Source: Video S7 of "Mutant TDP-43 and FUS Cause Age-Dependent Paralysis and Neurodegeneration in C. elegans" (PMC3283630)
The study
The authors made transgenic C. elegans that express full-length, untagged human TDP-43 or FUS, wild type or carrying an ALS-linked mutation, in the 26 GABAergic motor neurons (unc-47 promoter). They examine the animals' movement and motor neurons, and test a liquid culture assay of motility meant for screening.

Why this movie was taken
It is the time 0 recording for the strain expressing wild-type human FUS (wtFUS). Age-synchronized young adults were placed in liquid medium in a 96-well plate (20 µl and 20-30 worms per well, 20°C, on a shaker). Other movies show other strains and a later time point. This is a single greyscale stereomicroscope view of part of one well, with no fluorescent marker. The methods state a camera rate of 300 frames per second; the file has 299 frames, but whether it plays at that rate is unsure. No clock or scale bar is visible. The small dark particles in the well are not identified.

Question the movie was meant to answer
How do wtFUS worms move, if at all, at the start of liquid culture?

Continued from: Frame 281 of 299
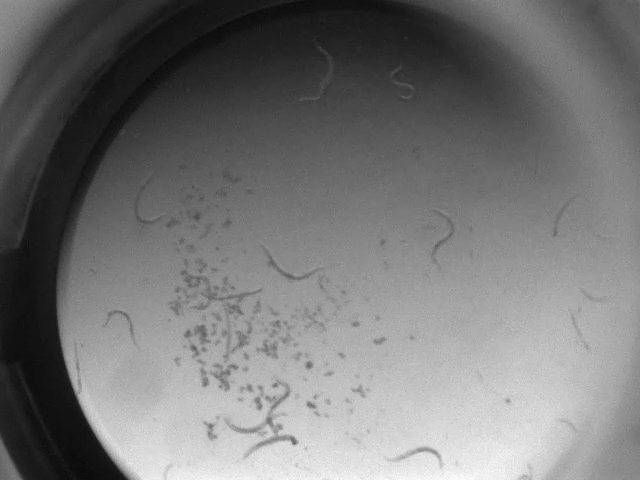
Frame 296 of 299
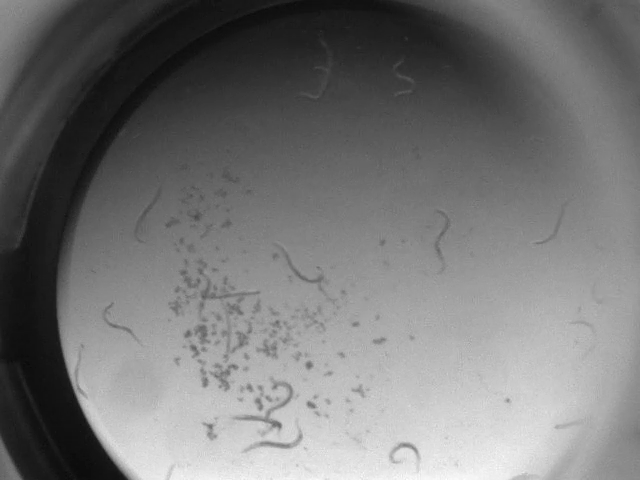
The motor circuits of the active worms are still cycling as the recording ends, so wtFUS has not abolished swimming at time 0. The worm at the upper edge of the particles goes from U to arch by frame 286-288, and the bend then travels along its body until a U is re-forming at 296, about 15-17 frames per cycle. The swimmer at the lower edge goes arch, U, then curls almost into a ring, showing that deep bends can occur within a fast stroke. The slow left-edge swimmer only reverses its bend at one end by 293-296, again about half a stroke.

The lower-left worm, lying over the end of the larger hooked worm, passes from U through S to arch by about 288, then straightens with one end folded, while the hooked worm holds its hook. Its circuit keeps alternating despite the contact. The central worm still lies almost straight across the particles, with only slight flexes, so one fast swimmer has stayed nearly inactive since about frame 201.

The faint straight object among the particles stays still. Slow strokes and long holds could reflect weakened GABA inhibition, but only control strains could show this.

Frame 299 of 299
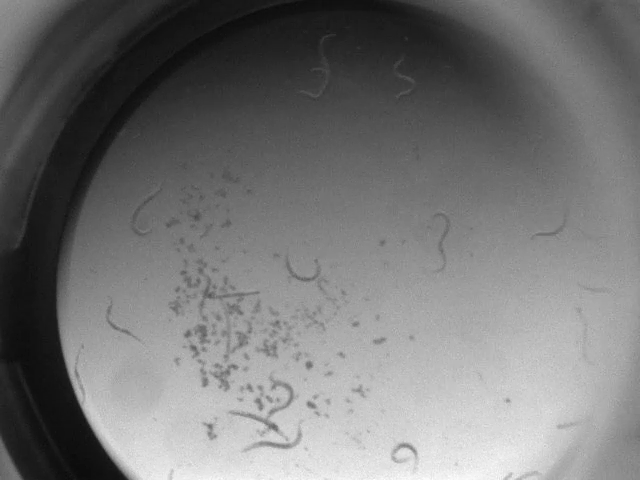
The motor circuits are still driving strokes when the recording stops. In the worm at the upper edge of the particles, one muscle side keeps shortening, so the U that was re-forming at frame 296 is complete by 298-299, about 17 frames after its last one. The swimmer overlapping the larger hooked worm relaxes its folded end and lengthens into a shallow arch, the upper-left worm spreads its end bend into a hook, and the lower-edge worm tightens its curl almost to a ring. The left-edge swimmer only partly unbends one end. The larger hooked worm, the almost straight central worm and the faint straight object among the particles hardly change.

At time 0, then, most wtFUS worms swim with reversing bends, and the long coils followed through the movie eventually released, although one fast swimmer fell nearly still about 100 frames ago and has not resumed. FUS in GABA neurons has therefore not caused general paralysis. Whether the slow strokes, lulls and held coils reflect mildly weakened GABA inhibition remains a guess from this recording alone, and it cannot show whether motility declines later.

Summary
Swimming in *C. elegans* depends on cholinergic motor neurons contracting muscle on one side while GABAergic neurons relax the opposite side, so bends alternate and travel along the body. In these worms the GABAergic neurons carry wild-type human FUS. From frames 1-18 onward, most visible worms reversed their bends, and the fastest cycled every 13-16 frames. If the file runs near 30 frames per second, which is my inference, this is about two strokes per second over a ten-second recording.

Behaviour was uneven. The left-edge swimmer was slow. It ringed briefly near 67, then coiled toward its other side, stayed shut from about 133 to 172 and unwound by 186. A worm near the upper wall closed into a ring by 107 and opened only from about 240. Some fast swimmers weakened and recovered, such as the worm at the upper edge of the particles, which barely bent from about 193 but was back to full strokes by 218-232. The central worm swam fast until about 200, then lay almost straight to the end. A faint straight object among the particles, perhaps a worm, never moved. Fast strokes continued to frame 299.

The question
At the start of liquid culture, most wtFUS worms move, and many swim well, with full alternating bends. Frames 1-18 and 53-80 show repeated reversals. Frames 158-165 show neighbours making half-strokes in different phases, so fluid drift cannot explain the motion. Frames 273-299 show swimming persisting to the end. Slow strokes, lulls and long coils occur too, but the followed coils released.

The movie therefore answers clearly whether they move, and partly how. The paper's time 0 controls look broadly similar: one N2 swimmer cycled every 12-14 frames, another about every 25, and one unc-47p::GFP worm held a coil for about 30 frames. These are examples rather than counts, so mild impairment is not excluded. Alternation alone does not prove that the GABA neurons are healthy, because worms without GABA transmission still alternate, only more slowly and with smaller bends [PMC7986531].

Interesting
1. Some worms hold coils through several neighbouring strokes, then release (left edge, 133-186; upper wall, about 107-240), and the left-edge worm coiled toward both sides in turn. This could mean late GABA relaxation of the shortened muscle inside the coil, or ordinary coiling, which the GFP control also shows. Confidence in the holds is high, in the cause low. Blind scoring of coil duration against non-transgenic siblings and GABA-deficient *unc-25* mutants would test this, alongside calcium imaging of both muscle sides.

2. Fast swimmers weaken and recover at nearly their previous pace (about 193-232), and one stopped for the last 100 frames. This could reflect a switch between active and quiet states, which wild-type worms also show in liquid [PMC2834598], rather than failing muscle. Confidence is moderate, because rolling can hide bends: the lower-left worm looked straight near 51-67 while its outline shortened rhythmically. Longer recordings from two angles, with controls, would separate these.

3. Stroke rate differs between age-matched neighbours: after uncoiling, the left-edge worm takes about 30-40 frames per cycle while others take 13-16. Variable FUS levels might contribute, but so might health or handling, and N2 worms vary too. The difference is clear, the cause a guess. Tracking individuals, then measuring FUS by immunostaining and imaging labelled GABAergic neurons, would test it.

